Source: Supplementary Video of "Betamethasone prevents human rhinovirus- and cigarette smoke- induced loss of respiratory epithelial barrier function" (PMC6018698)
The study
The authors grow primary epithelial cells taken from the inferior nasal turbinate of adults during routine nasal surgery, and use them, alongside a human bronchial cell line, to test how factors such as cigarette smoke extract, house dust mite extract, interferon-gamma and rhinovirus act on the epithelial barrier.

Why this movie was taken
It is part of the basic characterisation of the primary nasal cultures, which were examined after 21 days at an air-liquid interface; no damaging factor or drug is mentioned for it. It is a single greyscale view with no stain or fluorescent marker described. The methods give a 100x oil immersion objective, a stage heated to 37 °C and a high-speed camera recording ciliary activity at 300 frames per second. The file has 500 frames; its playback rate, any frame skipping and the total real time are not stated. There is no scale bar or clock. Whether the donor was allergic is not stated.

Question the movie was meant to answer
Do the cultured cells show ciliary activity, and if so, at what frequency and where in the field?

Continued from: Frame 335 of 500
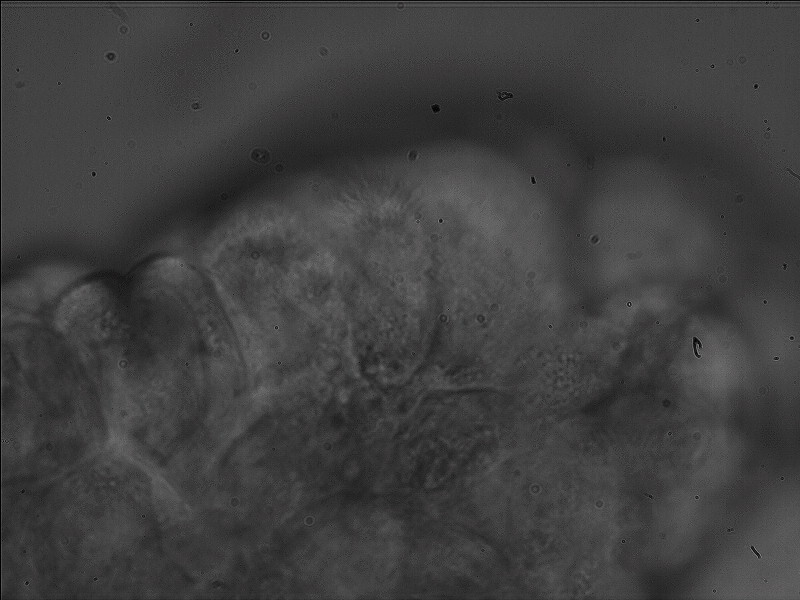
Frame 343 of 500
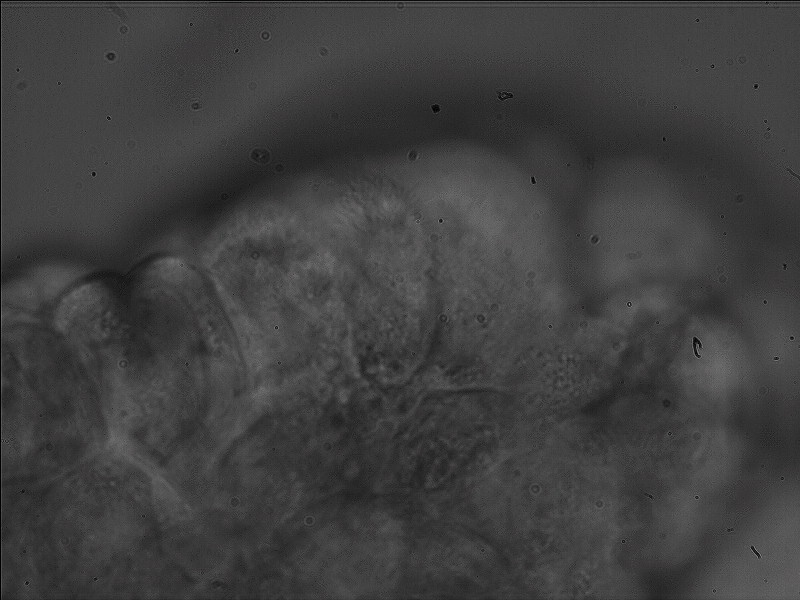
The tuft folds its cilia down from the open fan toward a shorter, more compact posture. The fan changes little at first. Strands on the fringed neighbour's side then gather into darker, slanted shafts, and in the last few frames they begin to shorten and curve over a still apical surface. This fits axonemal bending that carries the shafts down or out of the thin focal plane.

The cilia facing the neighbour have not yet reached the fully folded posture seen near frame 322, and their shape does not repeat that of 16 frames ago. They are about halfway back from full extension. If no frames were skipped, the interval lasts about 27 ms, so this pace fits the beat of about 26 frames followed so far.

The neighbour's fringe and the smooth domed cells show no clear stroke by eye.

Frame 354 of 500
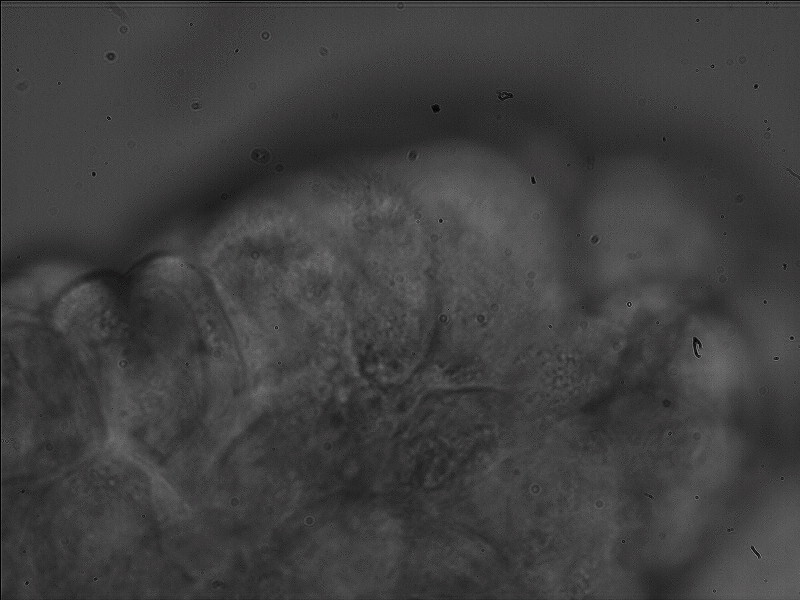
The tuft completes its fold and then starts to raise its cilia again. On the fringed neighbour's side, the strands draw into short, dark, curved and speckled shafts by mid-interval, then fade and end as finer, longer strands splaying outward and toward that neighbour. The apical surface stays put, so bending axonemes still explain the change best, with passage through the thin focal plane probably exaggerating the fading.

If no frames were skipped, this takes about 37 ms. The fold near frame 348 comes about 26 frames after the previous one, which keeps these cilia at 11 to 12 Hz. Far-side cilia are still changing when those facing the neighbour have begun to rise, so the two halves of the tuft are again out of step.

The neighbour's fringe and the smooth domed cells show no clear stroke by eye.

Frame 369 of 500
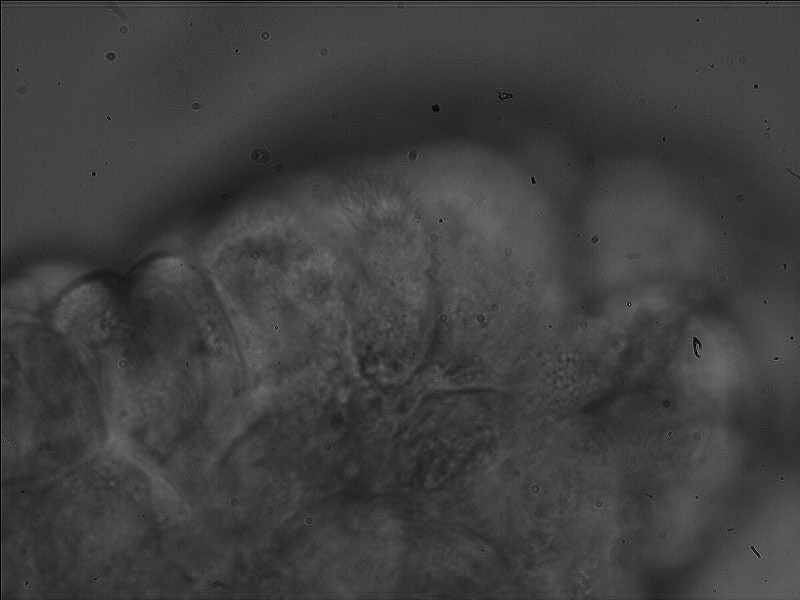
The tuft brings its cilia up from a low, faint posture into a broad fan, and those facing the fringed neighbour then begin to return. The strands leaning toward that neighbour soften at first and reappear as short, slanted cilia. They sharpen within two or three frames into splayed, partly curved shafts and join a fine, brush-like fan above a still apical surface. By the end they are closing again, while the far-side cilia still stand out.

If no frames were skipped, the interval lasts 50 ms. Full extension on the neighbour's side comes near frame 362, about 27 frames or 90 ms after the last one, which gives about 11 Hz. On this side the cilia extend and fold at similar speeds, so unequal power and recovery strokes are not evident in this view.

The neighbour's fringe and the smooth domed cells show no clear stroke by eye.

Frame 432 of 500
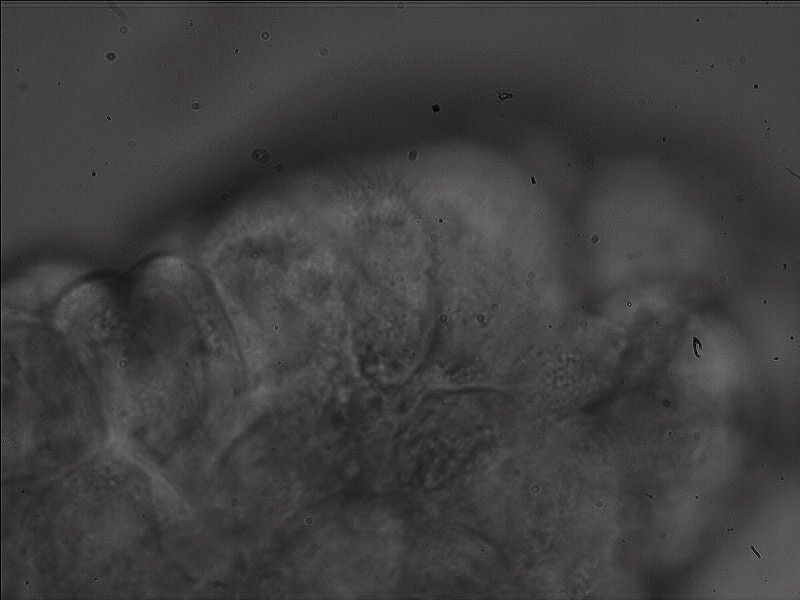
The tuft sustains its beat over a longer stretch, about 0.2 s if no frames were skipped, and its cilia run through much the same series of postures twice. From the broad fan, the strands on the fringed neighbour's side shorten, lean distinctly toward that neighbour, then shorten into more upright shafts. They lean again as long slanted strands, and end as short, dark, spiky cilia above a still apical surface. Continued cycling implies that the axonemal dyneins remain supplied with ATP.

These cilia fold near frames 375, 403 and 426, or 28 and 23 frames apart, an average near 12 Hz with some variation between beats. The far-side cilia reach one extreme near frames 385 and 421, 36 frames apart, or about 8 Hz. The difference in rate between the two halves therefore persists.

The neighbour's fringe still shows no stroke by eye, though its cell keeps the faint variation near 15 Hz. The smooth domed cells show no ciliary motion.

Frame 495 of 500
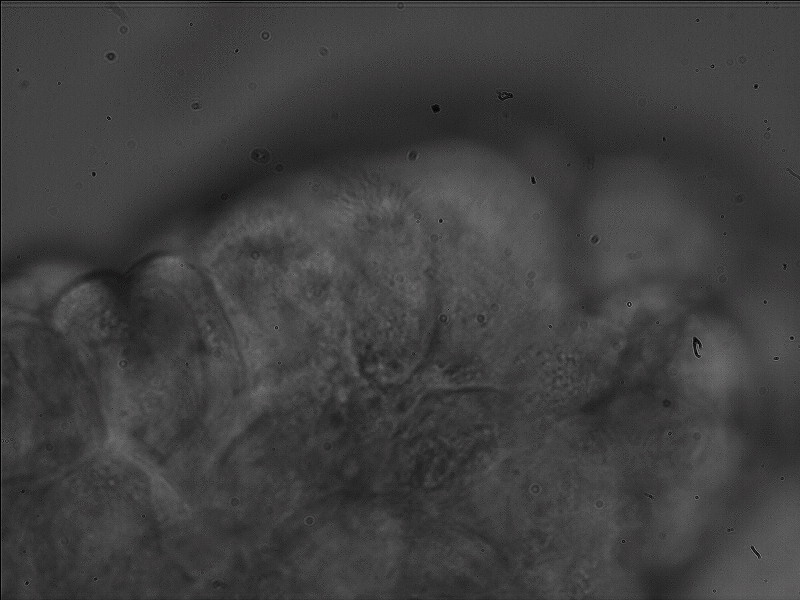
The tuft is still beating as the recording nears its end, with no sign of pausing, so its axonemes appear to remain powered throughout the roughly 1.65 s filmed so far, if no frames were skipped. The short, spiky cilia open into a soft fan and shorten to a speckled tuft, then extend as slanted strands toward the fringed neighbour. They stay slanted, shorten and soften again, and finish long and splayed above a still apical surface.

On the neighbour's side the folds fall near frames 452 and 478, each 26 frames after the one before, or about 87 ms. These cilia have now made 18 beats between frames 10 and 478, an average of 11.5 Hz. Far-side cilia average only 9 to 10 Hz.

The neighbour's fringe makes no stroke that can be followed, but its cell alone among those around the tuft keeps a faint rhythm near 15 Hz. It may carry beating cilia outside the focal plane. The smooth domed cells remain still, which does not show that they lack motile cilia.

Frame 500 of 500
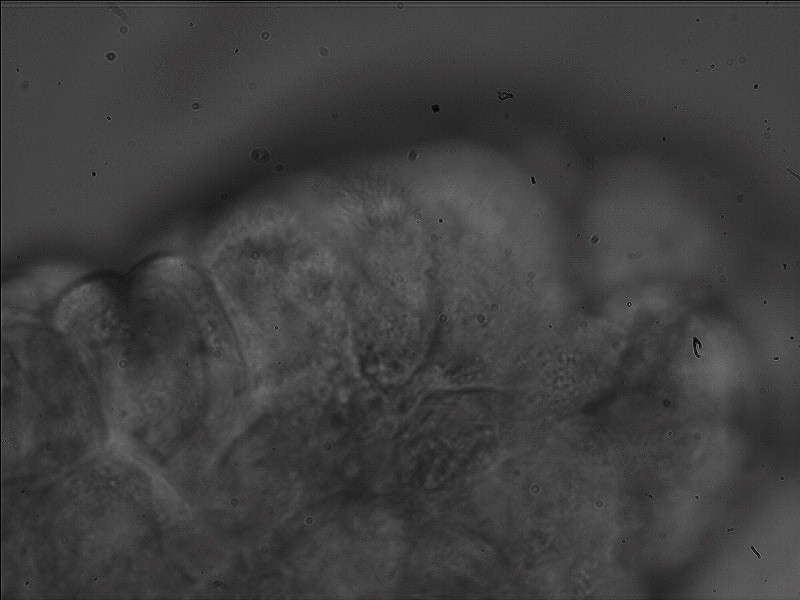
The tuft is caught partway through a stroke as the recording ends. Its long, splayed cilia soften for a frame or two, and those on the fringed neighbour's side then return as more distinct, slanted and partly curved shafts, while the apical surface stays put. If no frames were skipped, this takes about 17 ms, roughly a fifth of an 11.5 Hz beat. These cilia are coming back from full extension, and the gradual change fits continuing axonemal bending, with some of the sharpening probably due to cilia crossing the thin focal plane.

Over the whole movie, this culture clearly contains functioning motile cilia. Obvious beating is confined to the tuft, where cilia facing the neighbour beat at about 11.5 Hz and those on the far side at 9 to 10 Hz, with a fairly sharp boundary between them. In the zebrafish nose, cilia on the same cell beat at a similar frequency [PMC9940908], so the tuft may belong to two adjoining cells. The fringed neighbour's faint 15 Hz rhythm suggests a further ciliated surface out of focus. The smooth domed cells show no clear stroke, and the single focal plane leaves their ciliation unresolved.

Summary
Nasal basal cells differentiate into multiciliated and secretory cells at an air-liquid interface. In a multiciliated cell, ATP-driven dynein bends axonemes anchored on apical basal bodies; in the intact airway, coordinated strokes move mucus. Here, one ciliary tuft at the centre of the culture's free margin beats throughout, about 1.67 s if all 500 frames were taken consecutively at 300 per second. Its cilia visibly change posture by frame 64 (about 0.2 s), spread into an open fan at frame 128 (0.4 s), fold short near frame 348 (1.2 s) and are partway through another beat at frame 500. The apical surface and cell boundaries hold still, so bending cilia, not moving cells, best explain the change. Passage through the thin focal plane probably exaggerates it. The adjacent cell's short fringe makes no stroke that can be followed, yet that cell carries a faint 15 Hz rhythm. The smooth domed cells show no ciliary motion. Mucus transport, flow direction and the power stroke are not visible.

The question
The movie answers yes, and gives a frequency if the frames are consecutive at 300 per second. Beating that can be seen is confined to the central tuft. Cilia on the side facing the fringed neighbour make 18 beats between frames 10 and 478, averaging 11.5 Hz, with single beats lasting 23 to 30 frames. Cilia on the far side beat less regularly at 9 to 10 Hz. The second component near 23 Hz is the harmonic of the faster beat, because cilia pass similar postures outward and back. Both rates lie within the 5 to 17 Hz reported for human nasal cultures at 37 °C [PMC12193728]. The fringed neighbour adds a possible third rate of 15 Hz, too faint to see. A single focal plane cannot exclude motile cilia elsewhere.

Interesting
First, the tuft has two beat rates with a fairly sharp boundary between them. In the zebrafish nose, cilia on the same cell beat at a similar frequency [PMC9940908], so two adjoining or overlapping cells are likelier than one cell with two clocks, but their border is not visible at the tuft. I am confident of the two rates, not of the cell count. Membrane labelling with high-speed imaging would test it.

Second, the fringed cell varies in brightness at about 15 Hz across its apex and body, by well under 1%, in every stretch of the movie, and comparable cells nearby do not. The rate differs from both rates in the tuft, so passive shaking by the tuft is unlikely. Probably cilia above or below the focal plane shade or tug the cell; whether the visible fringe is microvilli or cilia stays open. Confidence in the rhythm is high, in its cause moderate. Focal stacks of live recordings, then acetylated tubulin and ezrin staining, would separate these.

Third, smooth domed cells bulge beside the ciliated cells. They may be secretory, immature, or swollen by stress or preparation. The domes are clear, their identity a guess. MUC5AC, FOXJ1 and viability staining, compared with undisturbed cultures, would help show whether the culture is patchily differentiated or damaged.

